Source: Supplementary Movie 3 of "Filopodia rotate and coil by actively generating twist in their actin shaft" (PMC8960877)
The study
The authors combine optical tweezers with confocal microscopy to study the movement, shape and forces of filopodia, thin actin-rich cell protrusions, in several cell types, and the behaviour of the actin shaft inside them.

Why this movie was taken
It is part of a bead assay for movement of the actin shaft. A membrane tether, treated as an artificially extended filopodium, was pulled from a human MCF7-p95ErbB2 breast carcinoma cell (p95ErbB2 not induced) with an optically trapped 4.95 µm bead, which was then stuck to the glass to hold the tether. A 0.99 µm tracer bead was placed on the tether with the trap, and the trap was turned off. Both beads are coated with vitronectin, which binds integrins that can link to actin inside. Cyan: F-actin (EGFP Lifeact-7). Purple: tracer bead. Gray (bluish-white in the frames): large holding bead, seen by reflection. Single panel, 3D reconstruction of confocal Z-stacks in a box with numbered axes (units not stated); 8 s per frame, 384 s in total.

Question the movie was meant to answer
How, if at all, does the tracer bead's position relative to the filopodium change over time?

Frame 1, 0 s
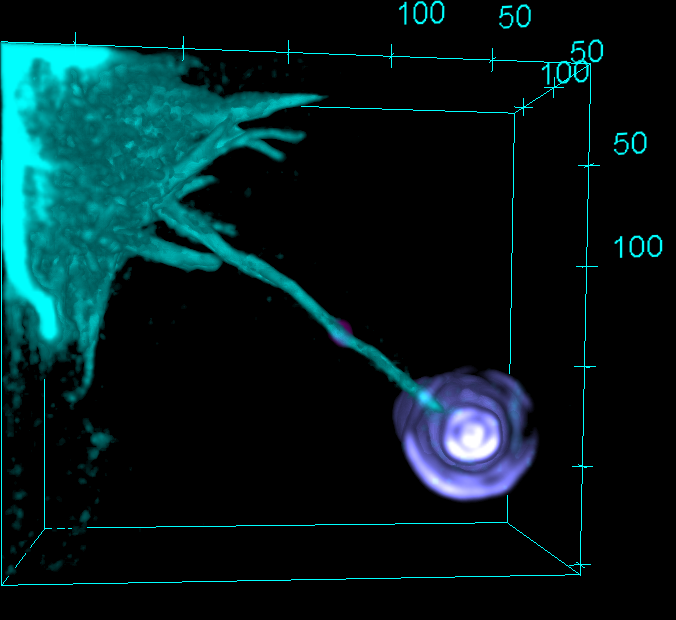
The MCF7 cell, a breast carcinoma cell, extends filopodia: membrane tubes that, in general, are supported by bundled actin filaments. Actin is typically added at the tip, while myosin and membrane tension draw the bundle back toward the cell body as retrograde flow. A tether pulled from the membrane can begin with little actin and then fill from the cell cortex, so it serves here as a filopodium of controlled length with its far end fixed.

Lifeact shows that this has already happened: F-actin runs continuously from the cell margin to the holding bead. The shaft is nearly twice as wide at its base as along its outer half, where its width is fairly even, and a bright spot of Lifeact marks its contact with the holding bead, probably actin gathered at the vitronectin-bound integrins. The shaft bends gently instead of running perfectly straight, so the actin may already be under some compression or torsion, though one frame cannot show that. Several shorter natural filopodia project from the same actin-rich edge.

The tracer bead sits partly behind the shaft, somewhat past halfway to the holding bead. Its vitronectin coat can engage integrins, and if these couple to the actin, the bead should report shaft motion: toward the cell for retrograde flow, around the shaft for rotation. If it holds only membrane, it should mostly drift or diffuse. No movement can be judged yet.

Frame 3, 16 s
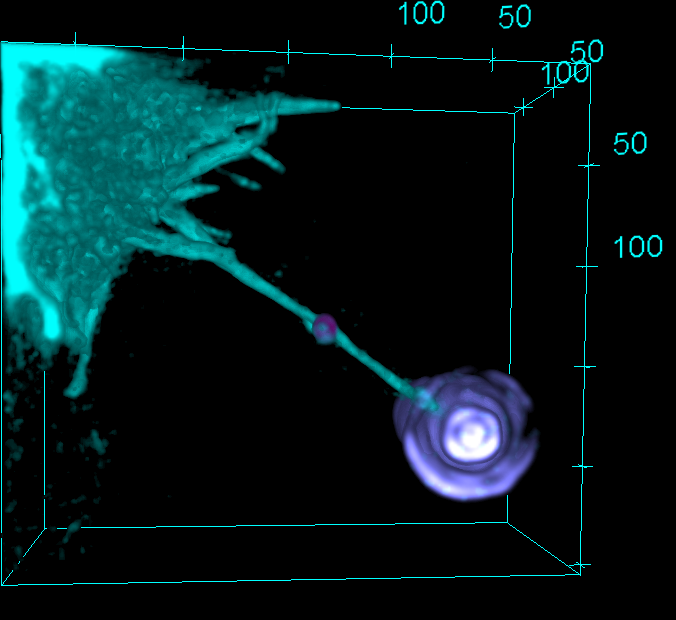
The tracer bead is moving around the shaft and slightly toward the cell, as expected if its vitronectin-bound integrins are coupled to actin that both turns and flows rearward. It starts partly hidden behind the shaft, is beside it at 8 s and lies in front of it by 16 s, after moving a little over half its own diameter toward the cell. Such an ordered change of side favours rotation over simple sliding, but this is less than one turn, so thermal wandering or bead rolling remains possible.

The F-actin shaft has also straightened, so the gentle bend noted earlier was transient; release of slack or torsion, or rearward pulling, could explain this. At its base, the shaft now appears to run into the neighbouring lower filopodium, perhaps by zippering, though overlap in depth could look similar. Farther along the edge, a natural filopodium has bent to cross its neighbour, so the cell's own protrusions are sweeping sideways too.

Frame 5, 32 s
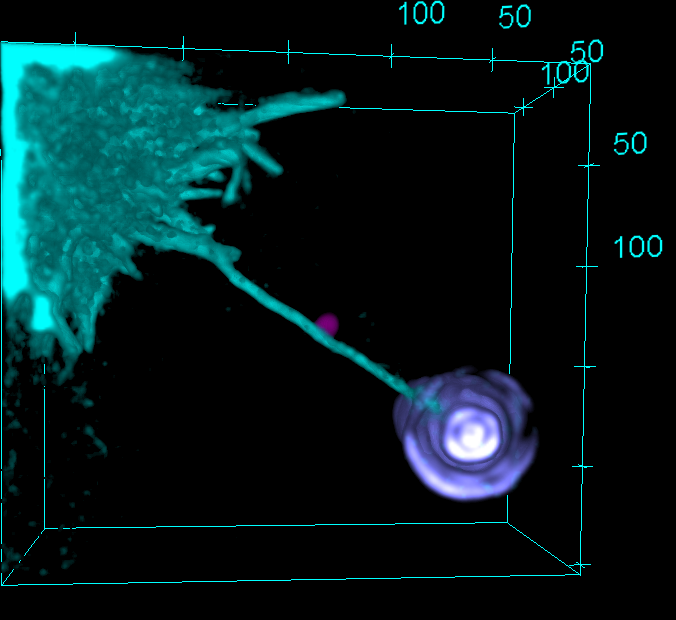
The tracer bead keeps travelling around the shaft, strengthening the case for rotation. It passes from in front of the F-actin at 16 s to the flank at 24 s, then sits partly behind it at 32 s. Over this interval it makes almost no net progress toward the cell, so the circling is not simply a by-product of rearward transport. Its integrins are probably linked to a turning actin core, with little retrograde flow at this site for now. The shaft stays nearly straight, so sideways bending does not explain the bead's change of side, although a rolling or loosely held bead still could.

The natural filopodium that had crossed its neighbour swings back, curls over and points steeply toward the tether by 32 s. Such a sweep could come from torque on its actin core, or from bending or pivoting at its base. At the tether base, the gap to the adjoining filopodium narrows until a short stub projects from a shared root, which favours zippering.

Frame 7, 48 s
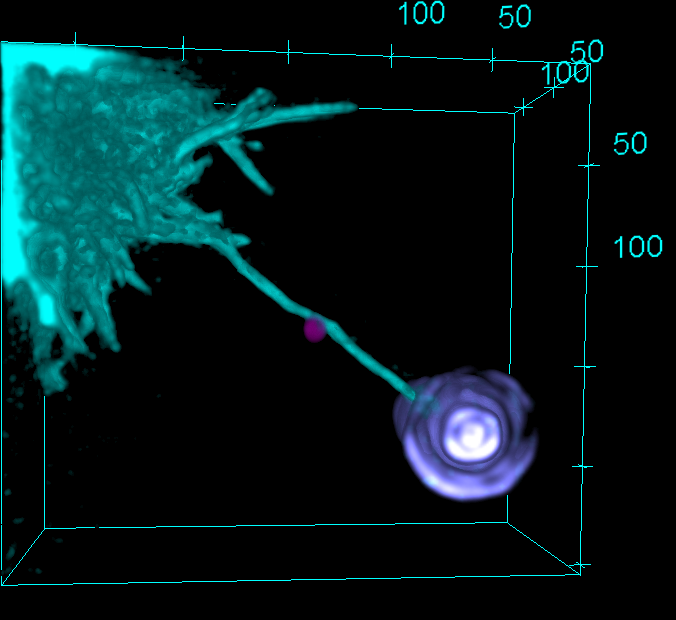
The tracer bead now completes about one turn around the shaft, and that consistent handedness makes random wandering a less likely explanation. From partly behind the upper flank at 32 s, it passes behind the F-actin by 40 s and emerges on the opposite flank by 48 s. Probably its integrins follow an actin core that turns roughly once in 40 s, although bead rolling is still possible. It also moves about a third of its diameter toward the cell, so slow rearward flow may accompany the faster rotation.

The shaft, straight at 32 s, bows locally beside the bead by 48 s. Torsion stored in a core held at its far end could cause such buckling, but the bead's own drag could too.

The steeply pointing natural filopodium is gone by 40 s, and at 48 s a filopodium lies across its upper neighbour, pointing away from the tether. It may be the same one swung round, but its path is not resolved. The stub at the tether base stays distinct, so zippering has not visibly progressed.

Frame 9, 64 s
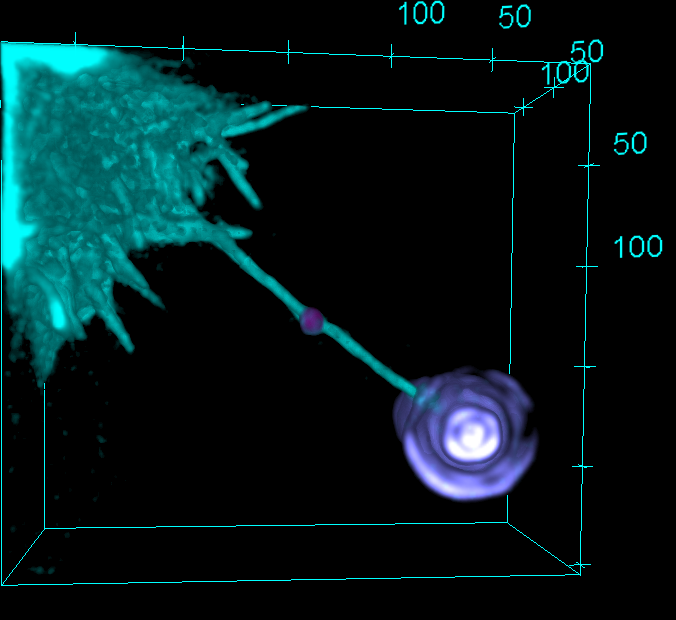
The tracer bead starts a second trip around the shaft with the same handedness, which strengthens the case for a persistently turning actin core. It leaves the flank it reached at 48 s, partly covers the F-actin at 56 s and sits squarely in front by 64 s, where it was at 16 s. That return took about 48 s, so the earlier rate of one turn in 40 s was only approximate. The bead also gains roughly a third of its diameter toward the cell, consistent with slow rearward flow of the actin that its integrins probably grip.

The bow beside the bead relaxes to a shallow bend as the bead comes to the front. The deformation may therefore come from the bead's load, or it may have rotated into depth; stored torsion is not required.

The long upper filopodium appears much shorter after 56 s, probably by tilting in depth, though rapid retraction is possible. Two filopodia on the lower edge reach further out, toward the tether.

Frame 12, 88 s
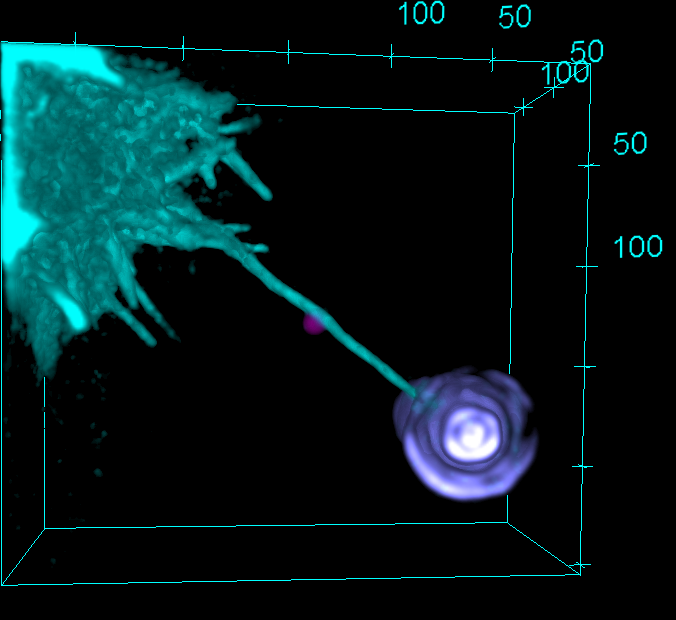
The tracer bead completes a second turn around the shaft, which makes a persistently rotating actin core, gripped through integrins, still more likely than wandering. From in front at 64 s it moves to the upper flank, lingers there through 80 s, and by 88 s is on the lower flank, partly behind the F-actin. It therefore probably passed behind between frames, keeping the same handedness. About 40 s separates this from its similar position at 48 s, but the pause shows that turning is uneven, perhaps from stick-slip at the integrin link or torque building up before release.

The bead makes no net progress toward the cell, so rotation continues without sustained rearward flow here. The shaft's slight bend switches sides, staying opposite the bead, which suggests that the two turn together as a loaded unit.

The thick root spreads outward along the tether and now bears two stubs, consistent with renewed zippering or cortical actin advancing. The upper filopodia shorten and fade from their tips, through retraction or tilting out of the imaged depth.

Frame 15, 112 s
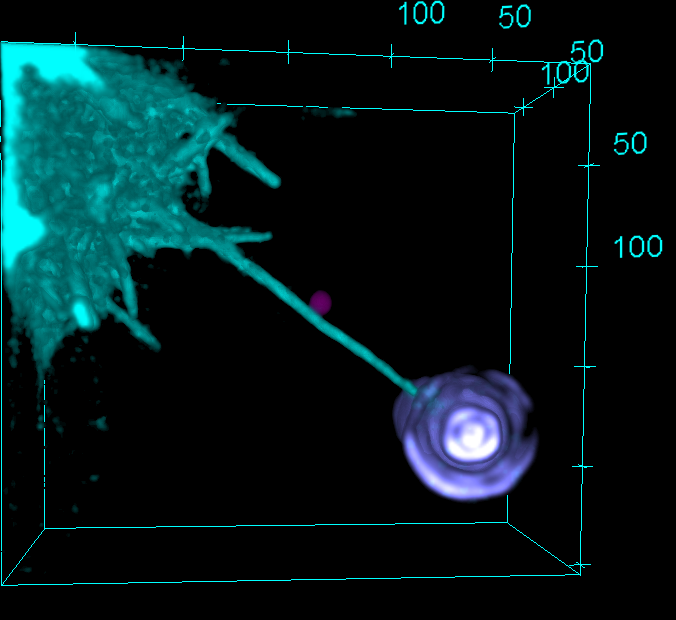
The tracer bead comes around the front of the shaft for a third time with the same handedness, so a rotating actin core that its integrins probably grip remains the best explanation. It stays on the lower flank through 96 s, lies in front of the F-actin at 104 s and reaches the upper flank by 112 s: a slow start, then a fast half-turn. Front passages at 16, 64 and 104 s give about 40 to 48 s per turn. The bead advances toward the cell until 104 s, then gives back about half of that, so any rearward flow is slow and intermittent, or the bead wobbles on its link.

The shaft, bent beside the bead at 88 s, is nearly straight by 112 s, so its bending remains reversible.

At the tether base, the two stubs converge while the lower one lengthens and swings away from the tether. Their fork has moved slightly cellward, which argues against steady zippering. A thin lower filopodium disappears, by retraction or tilting out of depth.

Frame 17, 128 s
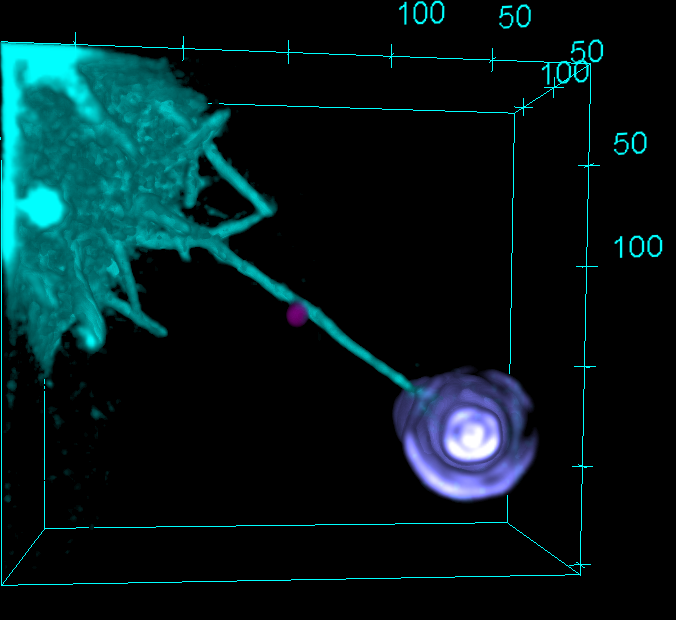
The tracer bead completes a third turn around the shaft, and this time its passage behind the F-actin is seen directly. It leaves the upper flank at 112 s, is veiled by the shaft at 120 s and emerges on the lower flank by 128 s. With the same handedness and about 40 s since its similar position at 88 s, a steadily driven actin core gripped through integrins remains the likeliest explanation, although bead rolling is not excluded. The bead holds its axial position until 120 s, then steps about half its diameter toward the cell, so rearward flow again appears intermittent. The shaft bends slightly away from the bead once more, as if the two turn as a loaded unit.

The remaining filopodium at the tether base swings away from the tether, while the long upper filopodium sweeps toward it and lengthens in view. Their tips meet by 128 s, through contact, perhaps adhesion, or merely overlap in depth.

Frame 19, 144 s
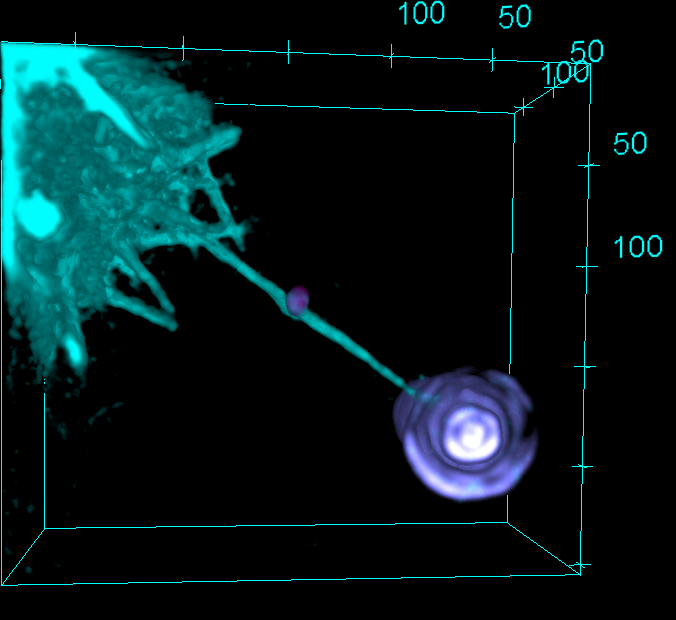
The tracer bead starts its fourth trip around the shaft, so the actin core that its integrins probably grip still appears to be driven in one direction. It pauses on the lower flank until 136 s, then swings in front of the F-actin by 144 s. Front passages at 16, 64, 104 and 144 s give 48, 40 and 40 s per turn: a fairly regular period with uneven motion within each turn, which argues further against random wandering. The swing also carries the bead about a third of its diameter toward the cell. A similar advance by 104 s was partly lost, so some of this axial movement may come from viewing a tilted orbit.

The upper filopodium's tip slides past the one at the tether base by 136 s, so the meeting I noted was not a lasting tip-to-tip adhesion. By 144 s both look shorter and the upper one thinner, through retraction or tilting. On the lower edge, two crossing filopodia shift until their ends nearly meet.

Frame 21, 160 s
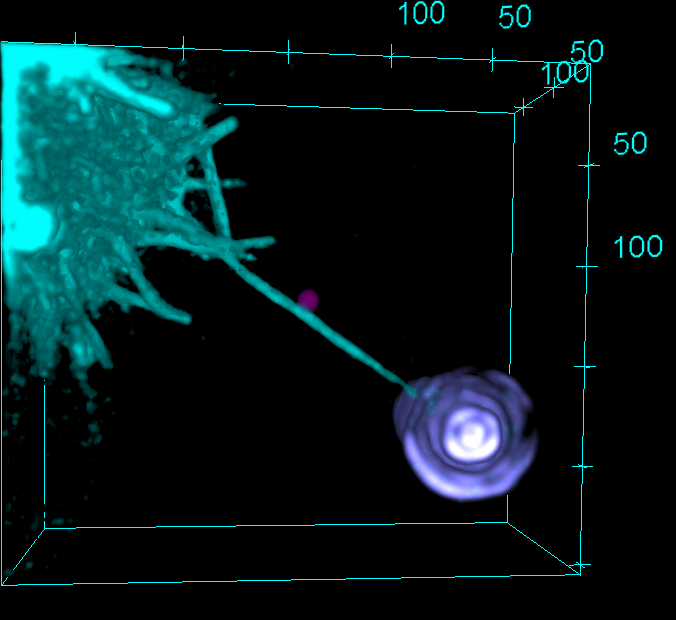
The tracer bead continues its fourth trip around the shaft with unchanged handedness, as expected if its integrins grip an actin core that keeps turning. It swings from in front of the F-actin to the upper flank by 152 s, then slows there, its near edge starting to slip behind the shaft by 160 s. A slow stretch on this flank recalls the pause before 80 s. The bead also shifts about a third of its diameter away from the cell, cancelling the advance made by 144 s. The same give-back on this flank at 112 s strengthens the tilted-orbit explanation and weakens that step as evidence for rearward flow.

Next to the holding bead, the F-actin shaft thins by about a third while the rest keeps its width. The core is probably flowing rearward faster than new actin is added at this end, though local disassembly would look the same.

At the tether base, the fork moves outward by roughly a bead diameter and the upper filopodium's tip now reaches it, consistent with renewed zippering, though overlap in depth remains possible. A thick filopodium over the cell body sweeps sideways, away from the tether, mostly before 152 s; torque on its own core or pivoting at its base could drive this.

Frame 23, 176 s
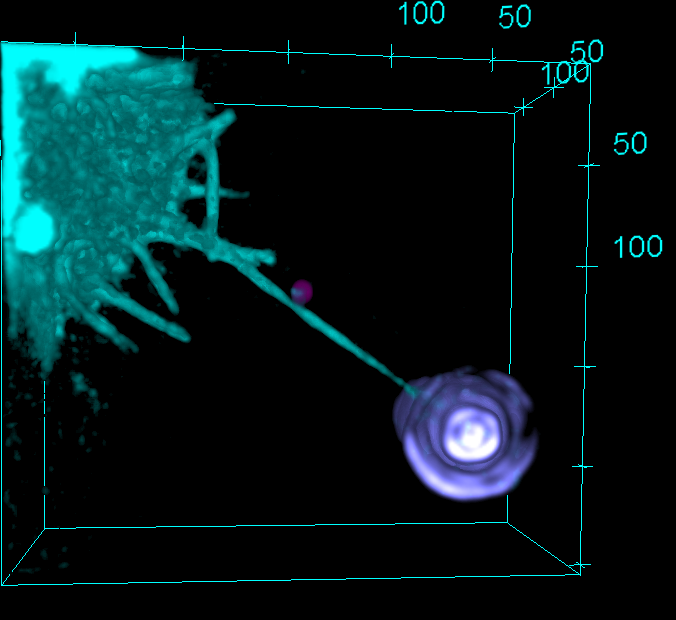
The actin core appears to turn faster now, though sampling leaves the last step ambiguous. The tracer bead passes from the upper flank at 160 s to the lower flank at 168 s, completing the fourth turn if it went behind the shaft as before, and is back on the upper flank by 176 s. A front passage would keep the handedness but mean roughly a turn in 16 s, perhaps as stored torsion is released; a brief reversal behind the shaft fits equally well. The bead ends about half its diameter nearer the cell on the same flank, so tilted-orbit viewing explains this poorly, and rearward flow is more likely.

The shaft's F-actin keeps thinning next to the holding bead, and by 176 s the narrow stretch is longer, with its thinnest point farther from that bead. This is what a poorly supplied stretch of core carried cellward by retrograde flow would look like. A weakened link to the fixed end could also let the core turn more freely, which would fit the faster turning.

At the tether base, the fork slips back cellward, so its earlier outward move was not steady zippering. The upper filopodium's tip follows it while its shaft arches, favouring real contact over overlap. On the lower edge, two crossing filopodia separate by 176 s, while the thick filopodium over the cell body sweeps farther away and is lost from view.

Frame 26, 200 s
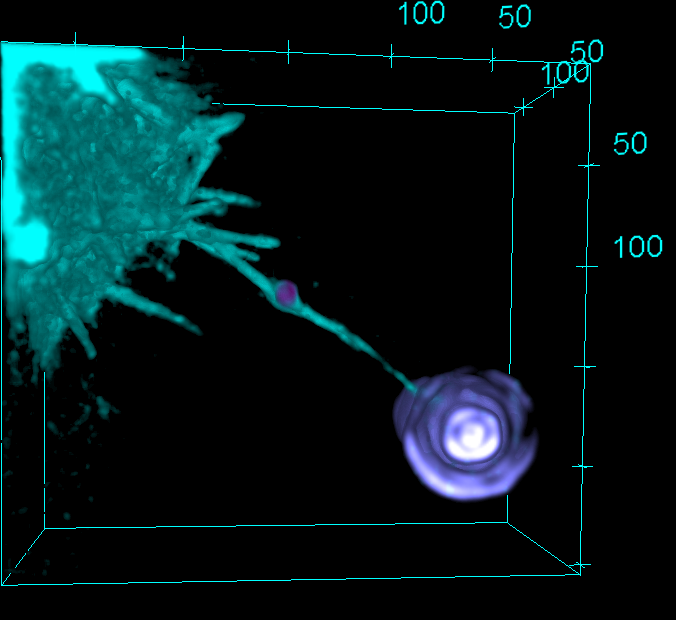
The shaft's F-actin core breaks near the holding bead while the tracer bead keeps circling. The narrow stretch thins to a thread by 184 s and parts at 192 s, leaving a tapered cellward end and small fragments; by 200 s a thin strand bridges the gap. Rearward flow outrunning actin supply at the tip, severing, or twist in a weakened core could each cause this. The bead stays on its path through the break, so the membrane tube presumably remains intact.

The tracer bead goes from the upper flank behind the F-actin at 184 s, onto the lower flank at 192 s and in front by 200 s, about three-quarters of a turn in 24 s with the same handedness. This favours the fast front passage before 176 s over a brief reversal, giving two turns since 144 s, roughly 28 s each. Turning therefore continues with little or no F-actin linking the core to its fixed end, so the drive probably lies on the cell side. The bead also ends about half its diameter nearer the cell, consistent with rearward flow. By 200 s the shaft undulates between the two beads, as a core that has lost its tight anchor might under torsion or compression, though bead drag could contribute.

At the tether base, the arching upper filopodium is pulled cellward and no longer joins the root by 200 s, while the root splits back to the cell margin: unzipping or separation in depth.

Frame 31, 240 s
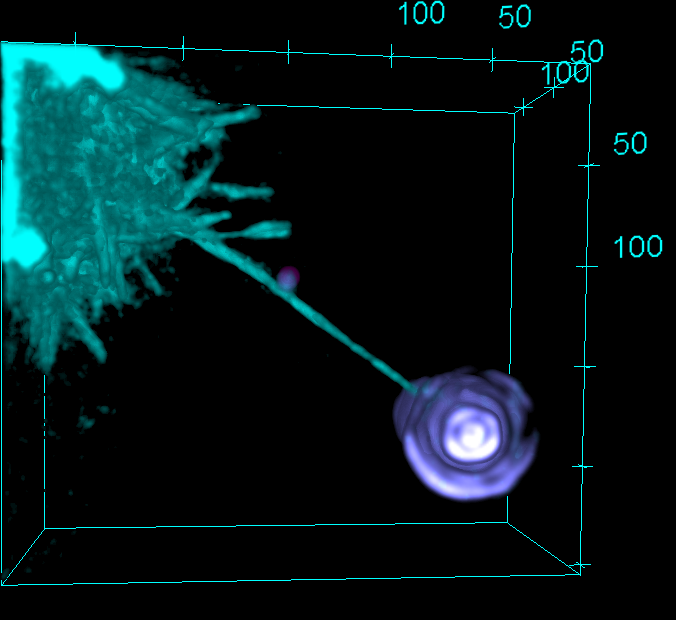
The F-actin core re-forms across the break while the tracer bead keeps turning with the same handedness, now at about 32 s per turn. The strand near the holding bead recovers to roughly two-thirds of its width before the break, and its thinnest point shifts about half a bead diameter cellward. This fits new actin added at the tip while the weakened stretch is carried rearward, although uneven refilling could shift the minimum too.

The bead goes from in front to the upper flank by 208 s, slips behind the F-actin at 216 s, emerges on the lower flank at 224 s, crosses the front near 232 s and regains the upper flank by 240 s, when Lifeact signal overlies part of it. At matching angles it sits a third of its diameter or slightly more nearer the cell after one turn, which a tilted orbit cannot explain; slow rearward flow probably accompanies the rotation. The shaft loses most of its undulation by 208 s and stays nearly straight, so rotation does not require visible buckling; renewed anchorage at the tip may have restored tension.

Near the tether base, two natural filopodia draw together, sweep toward the tether until 224 s, then swing away as one thickened process, consistent with zippering or twisting together, though overlap remains possible. The lower-edge filopodium shortens until lost by 224 s, through retraction or tilting.

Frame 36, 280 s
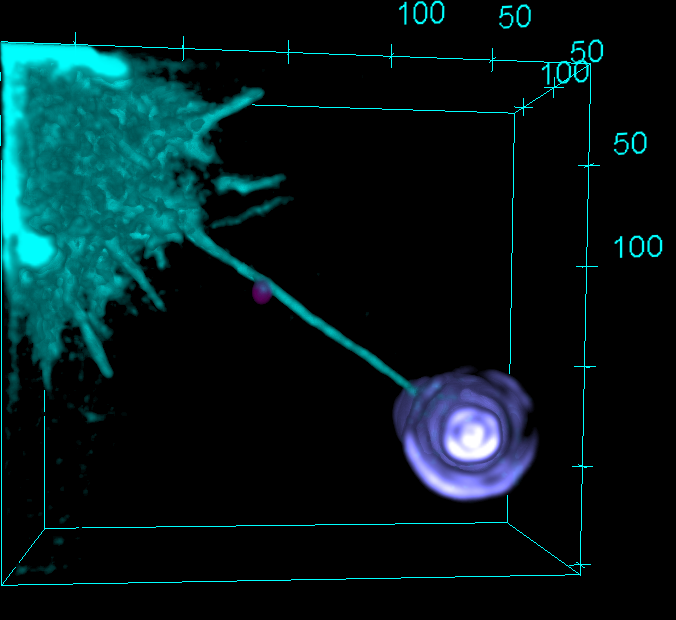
The actin core still turns with the same handedness, but less evenly. The tracer bead lingers on the upper flank for at least 16 s, slips behind the F-actin at 264 s, and is on the lower flank at 272 and 280 s, beginning to overlap the shaft. That is about 48 s since it last emerged there at 224 s, so the faster rotation was not maintained. The shaft stays nearly straight, so visible bending does not explain the pause; uneven drive or a slipping integrin link might. The bead ends about half its diameter nearer the cell, mostly on passing behind, so a tilted orbit may contribute alongside rearward flow.

The thickened process beside the tether base swings toward the tether until 256 s, then away, about 32 s after its last close approach. Such repeated sweeping suggests circling driven by its own core, though pivoting is possible. It shows two parallel strands at 256 and 272 s, so its filopodia probably lie side by side without fusing. Over the cell body, another filopodium swings one way until about 264 s and then back.

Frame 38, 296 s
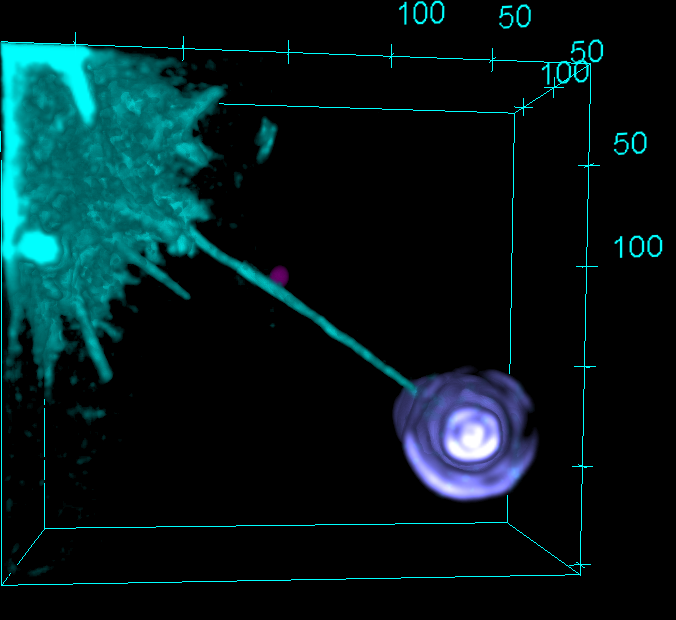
The actin core turns quickly again after its pause, with the same handedness. The tracer bead swings from the lower flank across the front of the F-actin at 288 s and reaches the upper flank by 296 s, about half a turn in 16 s. Yet the last front passage was near 232 s, so the whole turn took about 56 s, the longest so far: the pause, rather than uniformly slower turning, lengthened it. Stick-slip at the integrin link or torque released after resistance could explain this. The bead moves about a fifth of its diameter cellward on crossing the front, then about two-fifths outward, so tilted-orbit viewing or a loose link probably contributes, and this interval adds no evidence for rearward flow. Lifeact signal overlies the bead at 288 s and is gone by 296 s.

Near the tether base, two filopodia are distinct at 280 s; by 288 s only one arched process is visible, and by 296 s only a short segment farther from the tether, probably through sweeping and tilting in depth. The thick filopodium over the cell body swings steeply inward, while a lower-edge one pivots toward the tether, so the sweeping is not coordinated across the cell.

